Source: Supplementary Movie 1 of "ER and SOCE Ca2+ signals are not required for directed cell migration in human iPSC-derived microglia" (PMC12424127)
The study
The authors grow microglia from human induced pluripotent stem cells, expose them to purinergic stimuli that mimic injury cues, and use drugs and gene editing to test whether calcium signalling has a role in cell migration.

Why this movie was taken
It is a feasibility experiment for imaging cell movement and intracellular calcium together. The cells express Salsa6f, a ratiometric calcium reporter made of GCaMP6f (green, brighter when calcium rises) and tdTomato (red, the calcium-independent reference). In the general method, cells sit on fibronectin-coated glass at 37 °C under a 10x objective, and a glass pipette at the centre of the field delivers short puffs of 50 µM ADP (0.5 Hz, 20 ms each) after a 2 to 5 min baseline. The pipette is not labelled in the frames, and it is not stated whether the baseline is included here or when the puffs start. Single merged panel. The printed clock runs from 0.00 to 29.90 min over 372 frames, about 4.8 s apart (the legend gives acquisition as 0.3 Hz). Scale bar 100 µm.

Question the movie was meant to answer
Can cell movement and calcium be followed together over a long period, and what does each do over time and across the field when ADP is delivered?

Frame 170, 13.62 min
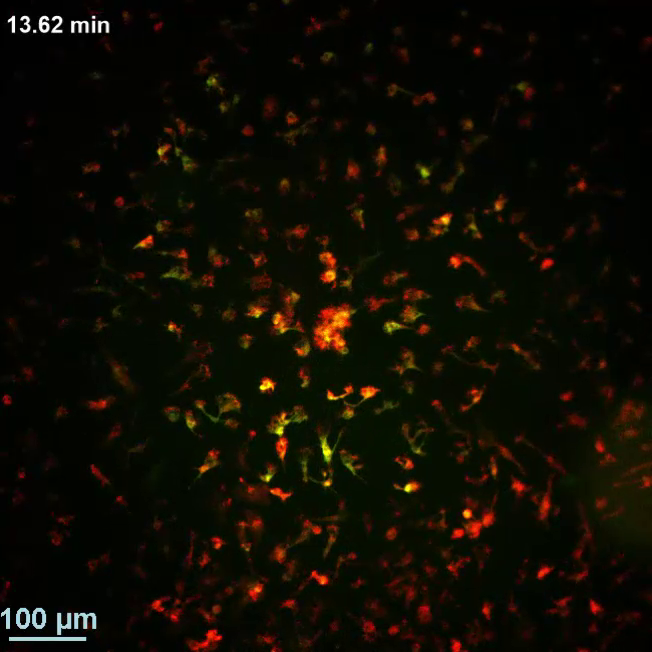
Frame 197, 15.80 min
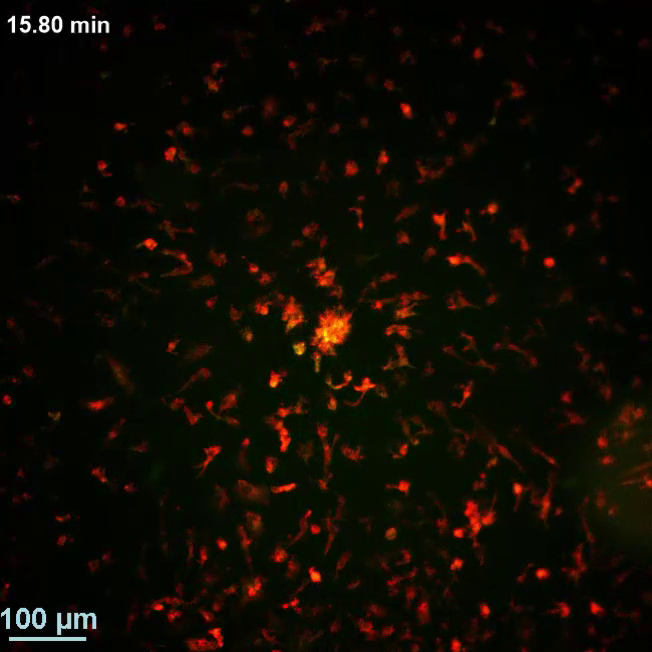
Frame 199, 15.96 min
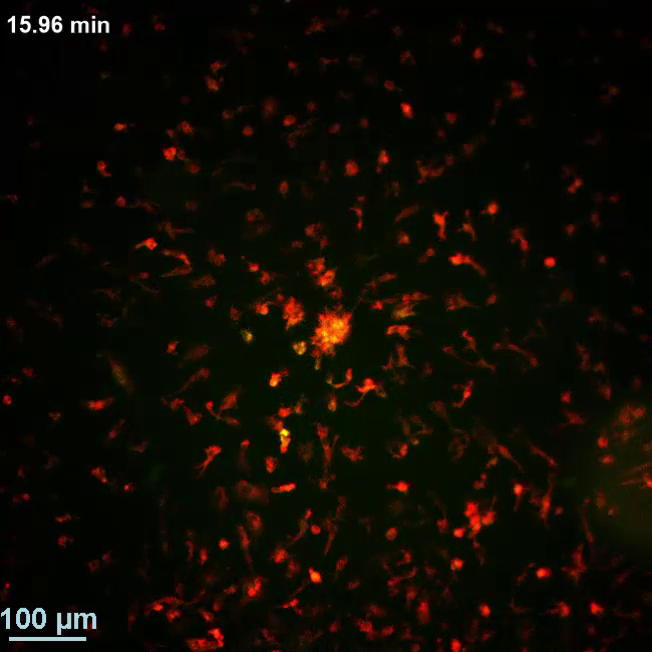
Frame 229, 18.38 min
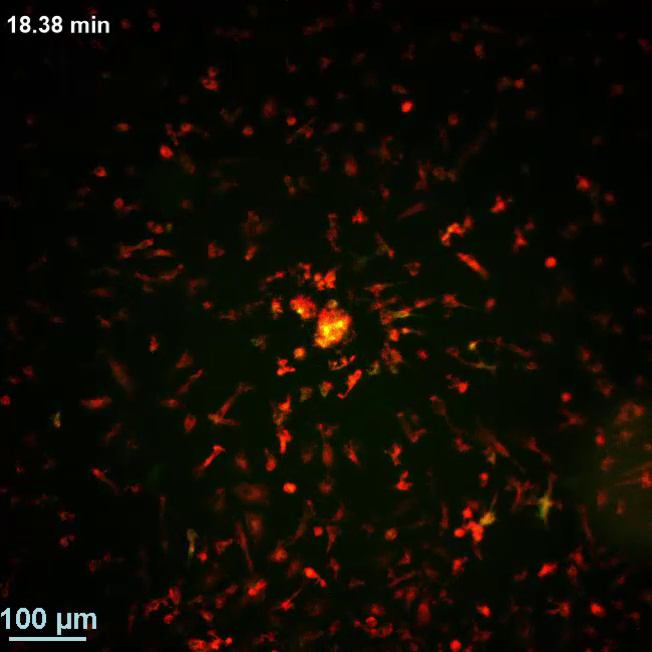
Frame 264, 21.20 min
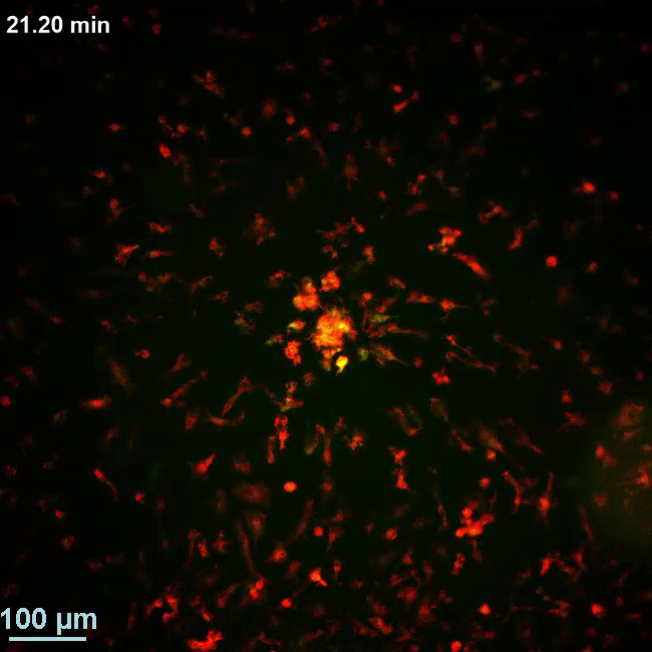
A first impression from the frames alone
Recruitment changes from long-range to short-range when the shared calcium plateau collapses, and the aggregate keeps growing. GCaMP6f falls relative to tdTomato on all sides between about 14.8 and 15.3 min, and the notes record that inward creep beyond 150 µm stops within about a minute. Cells near the aggregate still arrive at about 3-5 µm/min for a further 14 min, and a satellite group is absorbed. A single decaying ADP source could give a shrinking radius, but approach lasting this long in a shrunken zone raises the possibility that the aggregate makes its own attractant, such as ATP converted to ADP. It would be a two-stage recruitment: an injury cue first, then a relay by gathered cells. The end of puffing is inferred, not stated.

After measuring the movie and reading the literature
Late microglia gathering resembles the zone before stimulation
After the field-wide calcium signal ends, only microglia near the centre keep moving in, but in this one movie similar short-range attraction was already present before the stimulus and before any clump formed, so a slowly leaking ADP pipette could explain it without the cells making their own attractant.

Untested first: no puff log, dye trace or late purinergic block exists for this movie, so the source of late attraction cannot be proven. What can be tested is whether late short-range attraction requires an aggregate. It does not appear to.

The observation holds. The calcium ratio falls on all sides with half-times from 14.90 to 15.11 min while red is steady; cells above a ratio of 0.3 at 150-300 µm drop from 84/164 to 16/144. During the plateau 169/252 track segments at 300-400 µm move inward; at 18-24 min 81/165 do, while 102/136 at 50-200 µm still do. Block matching agrees.

The interpretation fails on an internal control. In the first two minutes, before the calcium wave and with no clump, 64/83 segments at 50-200 µm already moved inward against 54/102 at 200-300 µm. By shell it is 19/20, 21/27 and 24/36, the last marginal. Late velocities at 100-150 and 150-200 µm cannot be told from these (+0.30 [-1.20,1.76] and -0.18 [-1.52,1.06] µm/min). Movie 2 also starts with short-range inflow before far cells join.

The cheapest explanation is an ADP pipette that leaks weakly throughout and is puffed from about 2.1 to 14.9 min. In frames 1-3, 13/21 cells at 50-100 µm had raised calcium, against 3/36 at 150-200 µm. ADP-free pipettes do not attract (Fig. 1I-L), and P2Y12/13 block abolishes attraction (Fig. 2). Leak is inferred.

Some measurements go against a simple constant leak. Raised calcium at 50-100 µm is only 3/21 just after the fall and 7/19 late. Inflow at 50-100 µm is lower late than before (-2.51 [-4.61,-0.35]), perhaps because arriving cells are stopped by the clump, which is untested. A pre-movie test puff could explain part of the early calcium. The paper's dye trace, from another experiment, has a low baseline.

The relay is not excluded: 100-150 µm nominally speeds up after 24 min (+1.24 [-0.31,2.72]), but 150-200 µm does not change and 50-100 µm nominally falls. Leftover ADP is unlikely, with 0.06% of the gradient predicted at 125 µm after 14 min.

The paper analyses 10 min after ADP release and plots 120 s of calcium, including in Fig. 6, so neither phase is reported. Relay recruitment is shown in neutrophils (PMC7372224). What remains is technical: one movie, supported by a second, in which the baseline near the tip was not attraction-free.

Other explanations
1) Aggregate-made attractant (first reader), about 12% as main cause. For: clump roughly doubles, near approach lasts 14 min, and 100-150 µm velocity nominally rises from 18-24 to 24-30 min (+1.24 [-0.31,2.72]). Against: a similar zone existed with no aggregate; over the same interval 150-200 µm does not change (0.00 [-0.92,0.95]) and 50-100 µm nominally falls (-1.46 [-3.48,0.54]). Not excluded.
2) Puffing continued, weakened, or calcium desensitised, about 11%. For: no log; calcium is dispensable for migration in this paper, and Fig. 6 shows migration with calcium abolished. Against: far migration ends with calcium, within 0.2 min across rings.
3) Pre-movie test puff or prior polarisation, about 5%: fits the early zone and calcium decay, not the late arrivals.
4) Residual puffed ADP, about 2%: simple diffusion (assumed D 400 µm2/s, no degradation) leaves 4% of the gradient at 125 µm after 60 s and 0.06% after 14 min.
5) Drift, bleaching, flash or compression: rejected as the cause of the main pattern.

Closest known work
Nearest opened: PMC12424127 (source): same assay and distance-dependent ADP chemotaxis; differs in not analysing baseline motion or withdrawal. PMC8906810 (opened, passages): Salsa6f iPSC-microglia, ADP motility and microfluidic chemotaxis; no withdrawal clustering in the passages read. PMC7372224 (opened, passages): neutrophil clusters relay ATP through Cx43 and boost attractant synthesis, which is the proposed two-stage kind of recruitment, shown with perturbations in another cell type. PMC5553643 (opened, passages): ATP/ADP carry calcium waves between BV-2 microglia through P2Y12/13; no migration. Not opened, abstracts only: PMC8262914 (LTB4 relay), PMC4794234 (self-generated gradients). Two searches found no paper on pipette leak in chemotaxis assays; leak from puffer pipettes is established laboratory knowledge. Left as new: only the measured short-range inflow before puffing, a technical point.

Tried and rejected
Residual-ADP model. Drift, flashes and keyframes. Decoy centres as null: means near zero, but single decoys reach 0.5 before puffing, 1.14 at 15.6-18 min, and 0.84-1.53 in Movie 2, so small shell values should not be read. Convergence point: pre-puff (320,344), late (328,332) px, within bootstrap error, but not decisive because the clump forms at the tip, and it shifts to (288,284) in the plateau; repeating counts about (320,344) gives 60/82 inward before puffing. Recoil as true reversal: asymmetric, and a top patch shifts about 1.2 px. My first draft said the late profile was the same as the pre-puff one and that 200 µm was firm before puffing; the counts and the 50-100 µm difference made me narrow both. Satellite absorption seen in frames, not tracked. A guessed paper id was irrelevant. Legend 0.3 Hz and printed clock disagree, so absolute speeds could be about 1.45 times higher.

